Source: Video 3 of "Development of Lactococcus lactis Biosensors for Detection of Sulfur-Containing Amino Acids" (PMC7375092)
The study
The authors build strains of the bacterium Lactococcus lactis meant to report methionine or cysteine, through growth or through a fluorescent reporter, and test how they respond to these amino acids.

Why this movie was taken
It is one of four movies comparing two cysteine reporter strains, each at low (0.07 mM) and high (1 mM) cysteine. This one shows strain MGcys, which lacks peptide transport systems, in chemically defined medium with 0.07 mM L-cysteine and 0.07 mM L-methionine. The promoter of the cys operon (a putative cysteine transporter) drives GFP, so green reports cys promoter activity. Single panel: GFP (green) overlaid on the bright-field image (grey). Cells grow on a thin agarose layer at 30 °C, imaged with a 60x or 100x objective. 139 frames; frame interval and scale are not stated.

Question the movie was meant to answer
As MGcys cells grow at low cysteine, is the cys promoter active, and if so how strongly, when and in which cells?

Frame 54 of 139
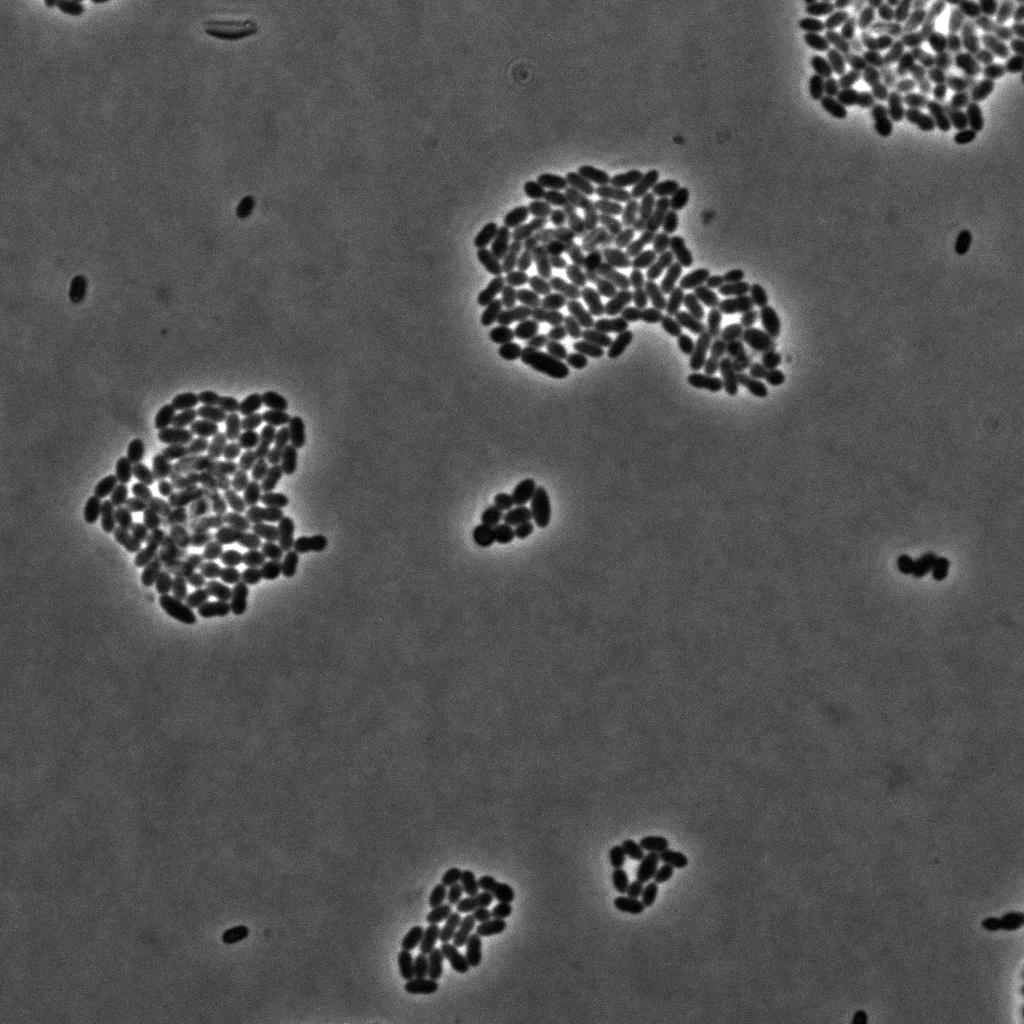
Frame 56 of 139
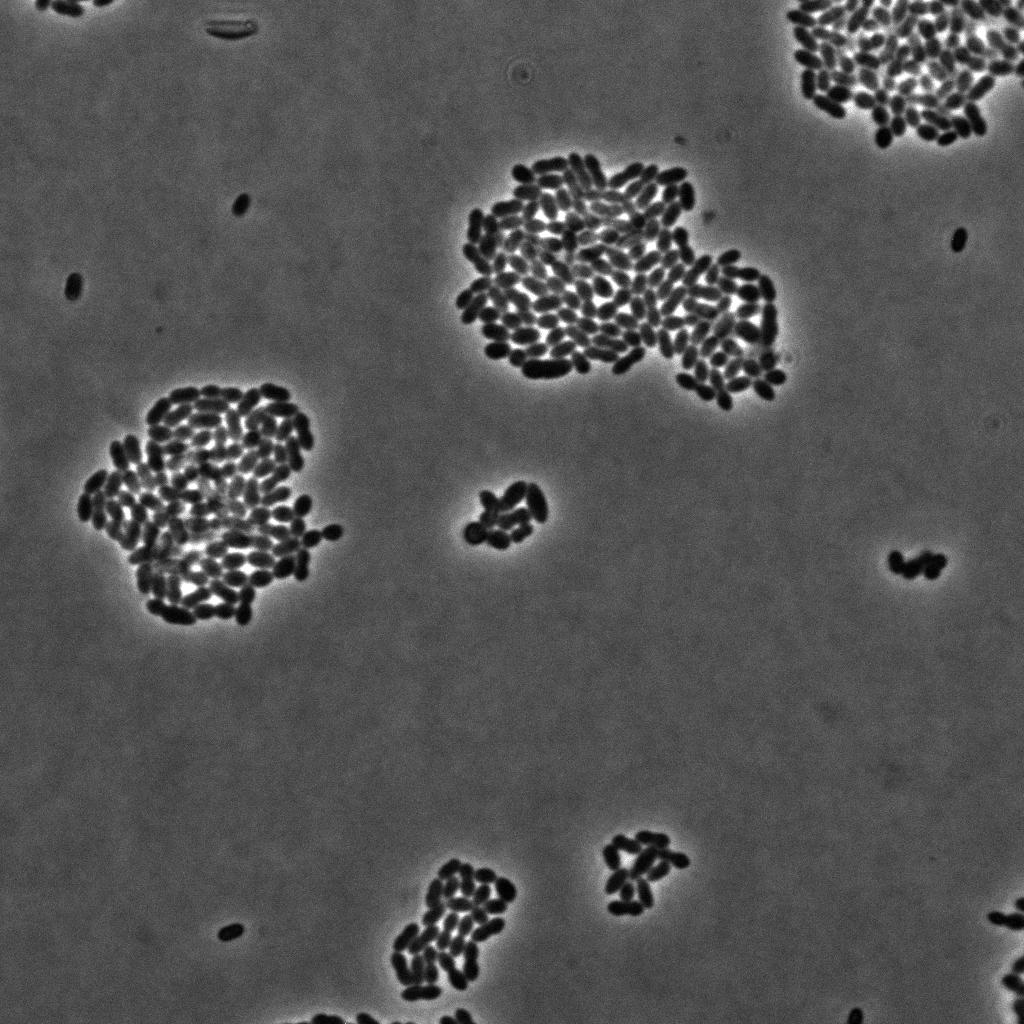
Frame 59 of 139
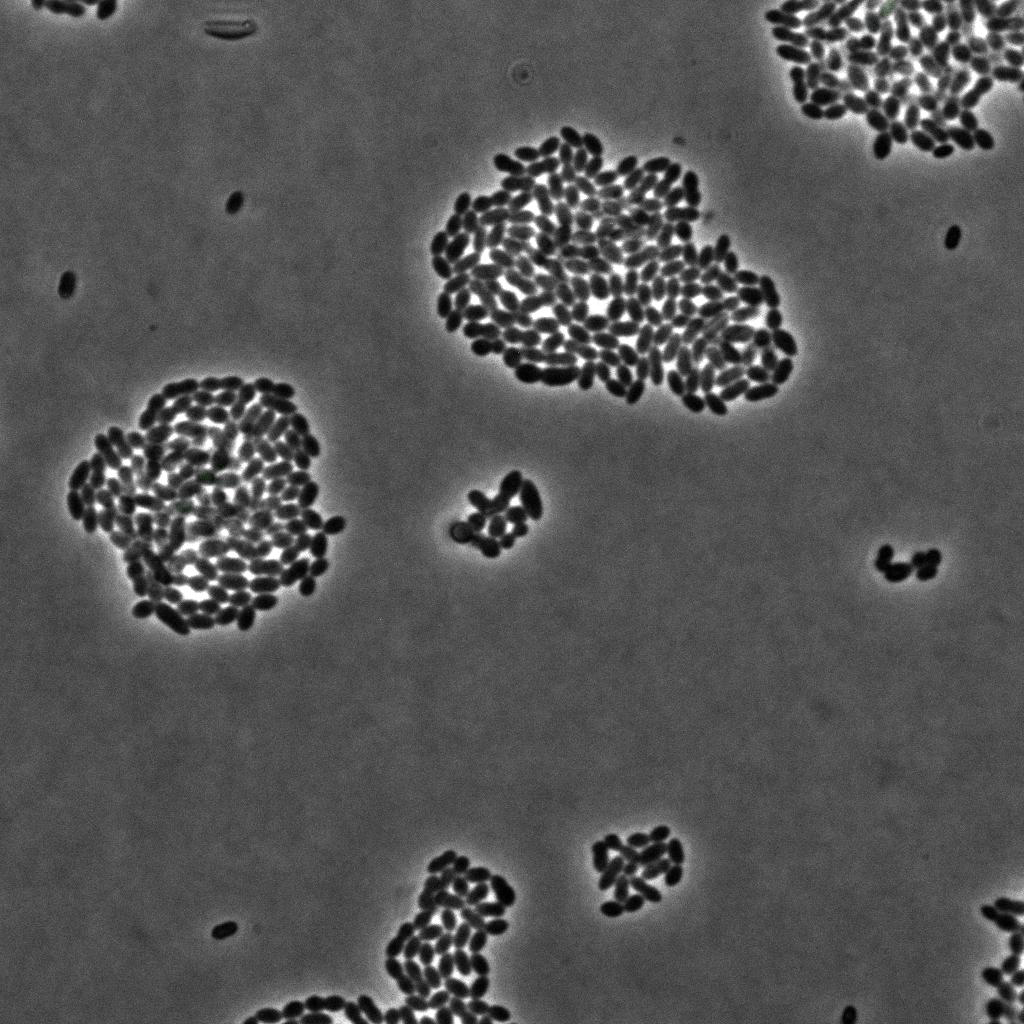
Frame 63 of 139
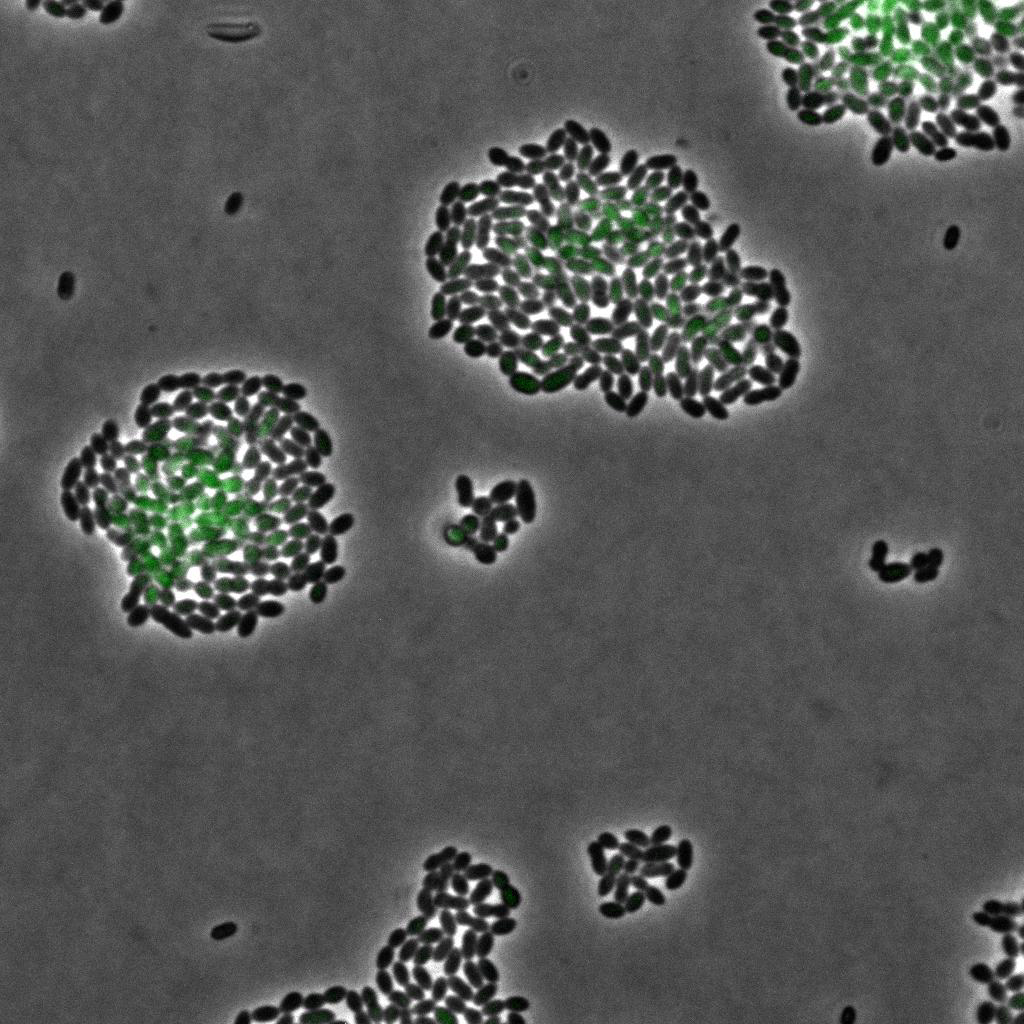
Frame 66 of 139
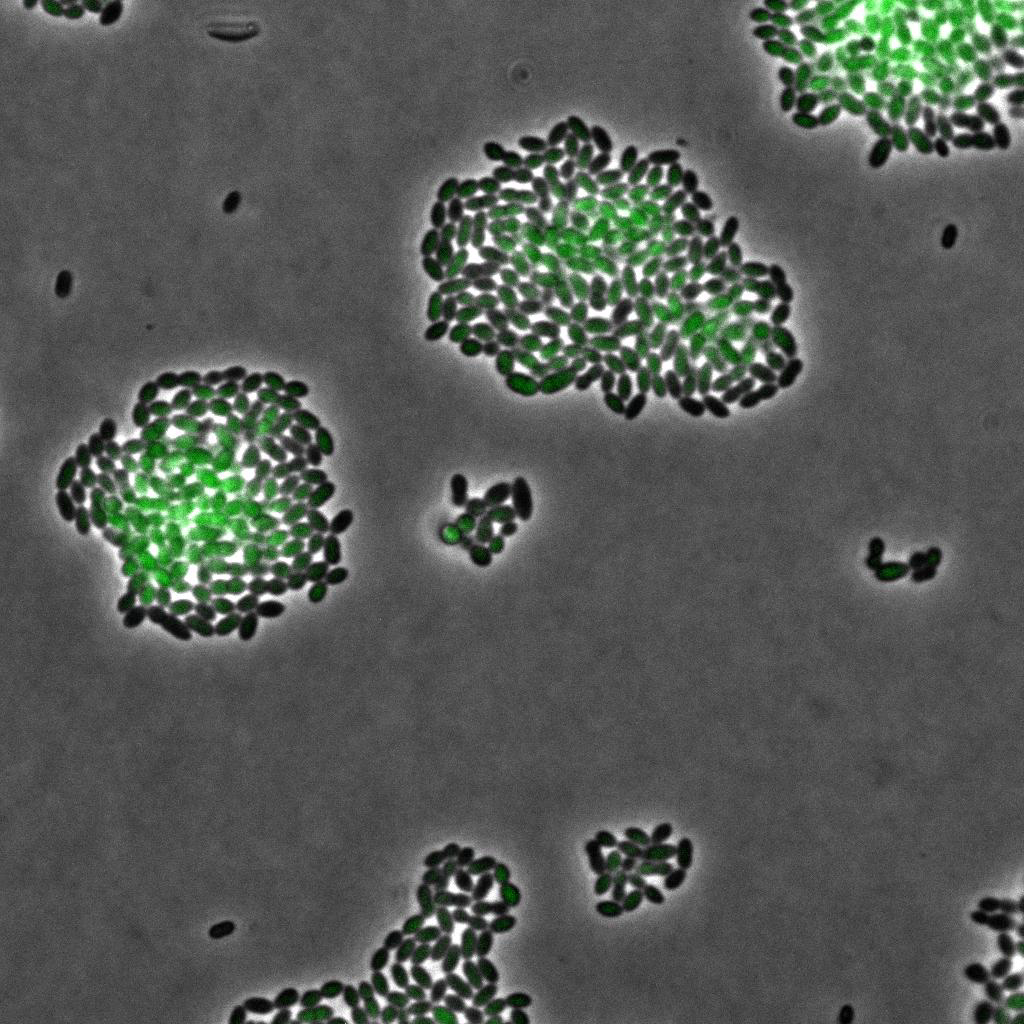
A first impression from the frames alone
The fused colony lights up at two separate GFP centres, one in each parent colony, with a weaker seam. Seen: the two lineages join at about frame 54 and share a broad front by frame 56. When cys-driven GFP appears (clear at 63) it forms two foci, one in the middle of each former colony. The two foci stay distinct through the rise (66-79) and the fade (103-120), although the seam is by then well inside the merged patch. The focus of the smaller parent is about as strong as that of the larger one. Inference: if output followed present depth inside the patch, the middle of the merged patch should lead. The pattern seems to remember geometry or history from before fusion, such as lineage position, an earlier onset below the display floor, or local stacking of cells at each old centre. Stacking is the main mundane explanation and cannot be excluded from an overlay.

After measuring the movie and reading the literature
Fused colony glows twice, probably where cells pile up
In the one merged bacterial colony available, two green bright spots appeared instead of one, most likely because cells had already begun to pile up inside each original colony, though cell thickness was never measured directly.

First, what is missing: nothing in this movie measures cell thickness, so the cause below is inferred, and it rests on one fused colony. The contrast index used to detect stacking also failed to generalise to the other colonies.

The pattern itself is real. After two MGcys colonies fuse at about frame 54, the green cys reporter appears in two bright zones, one in each former colony, with a dim seam between them. It is present in 6 of 6 frames mapped with clipped pixels excluded, from 62 to 120. The smaller focus equals the larger (127 against 128 at frame 74). The larger zone is a band, and a weaker third zone lies in the lower-left lobe.

The reader offered history before fusion, and named stacking as the mundane cause. Stacking is the better-supported reading. In grey frames, before any green is displayed, pale and overlapping cells are visible inside both parents by frame 54. Low bright-field contrast at frame 59, where gaps are filled in, matches GFP at frame 66 (rho -0.55, beyond 67 of 67 rotations). In a joint fit it carries most of the explained variance; pre-fusion depth adds 0.04 to R2 and present depth nothing. All 7 windows peak together at frames 74-77, with foci about twice the seam. Two layers would give that, but so would doubled promoter output. The earlier start and later fade at the foci follow from a display floor.

Against this reading: the index is weak in the left colony (-0.21), has the wrong sign in the cropped upper-right one (+0.19), and could not be run in the bottom one. Depth predicts GFP well in those two colonies (0.66, 0.61) and within the small parent's lobe (0.64), where contrast manages only -0.34. Since second layers start near centres, depth and stacking are hard to separate, and a small positional memory of promoter activity stays open.

Movies 1, 2 and 4 contain no comparable fusion. The source paper prints this very colony in Fig. 3B without comment; its text and supplementary figures treat population level. The nearest opened paper shows E. coli microcolonies starting a second layer near their centre, though collisions often move the start to the contact point (PMC4208374). Two stacks begun at or before contact need no new biology. The use of the finding is as a caution: such reporter images need a thickness control before they are read as promoter maps.

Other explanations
Memory of pre-fusion position or lineage (promoter truly higher in old-centre cells): ~12%. For: pre-fusion depth traced by optical flow beats present depth (rho 0.37 v 0.25) and keeps beta 0.25-0.26 beside contrast; depth is strong inside the small lobe (0.64). Against: stacking also starts at centres, so both predict this; flow tracing of overlapping cells is approximate; no separate time course. Not excluded.
Present depth or nutrient/oxygen gradient across the merged patch: ~9%. For: rho 0.61-0.66 in two unfused or less clearly fused colonies. Against, in this colony: 0.26 overall, beta 0.02-0.03 after contrast.
Earlier onset below the display floor: ~4%. For: foci appear first. Against: all 7 windows peak at frames 74-77; an earlier rise and later fall are both what a floor does to a brighter signal.
Display or optics alone (clipping, halo, blur): ~5%. Clipped pixels excluded and pattern present at frames 62 and 120; the floor exaggerates contrast.

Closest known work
PMC4208374 (opened, passages), nearest: E. coli microcolonies under agarose start a second layer near the microcolony centre (relative distance about 0.2), by mechanics. Same: soft pad, second layer near a colony's centre. Differs: in their colliding colonies the second layer often, not always, began at the contact point; here overlap is visible inside both parents by frame 54, at or before contact, and the seam stays dim. Left as new: only that a reporter image of one fused L. lactis colony carries two such spots.
PMC7058034 (opened, passages): heritable ON/OFF states of the L. lactis methionine transporter reporter. Differs: here every window follows one scaled time course.
Not opened: PMC12106844, PMC6411370 (mechanics of E. coli colony growth), PMC10576782 (dual reporter in E. coli microcolonies).

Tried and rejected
Gap-fraction map by eye: inconclusive. Cell-by-cell tracking: many false points in the halo; replaced by an interior grid with flow tracing. First mask included the halo; replaced by a tight one. Contrast index in other colonies: weak in the left, wrong sign in the cropped upper-right, bottom colony failed segmentation; counted against the reading. Movie 4 joined chains: small and clipped. Searches for merged-colony reporter patterns: nothing closer than PMC4208374. 67 rotations are overlapping samples, so no p-value is claimed.

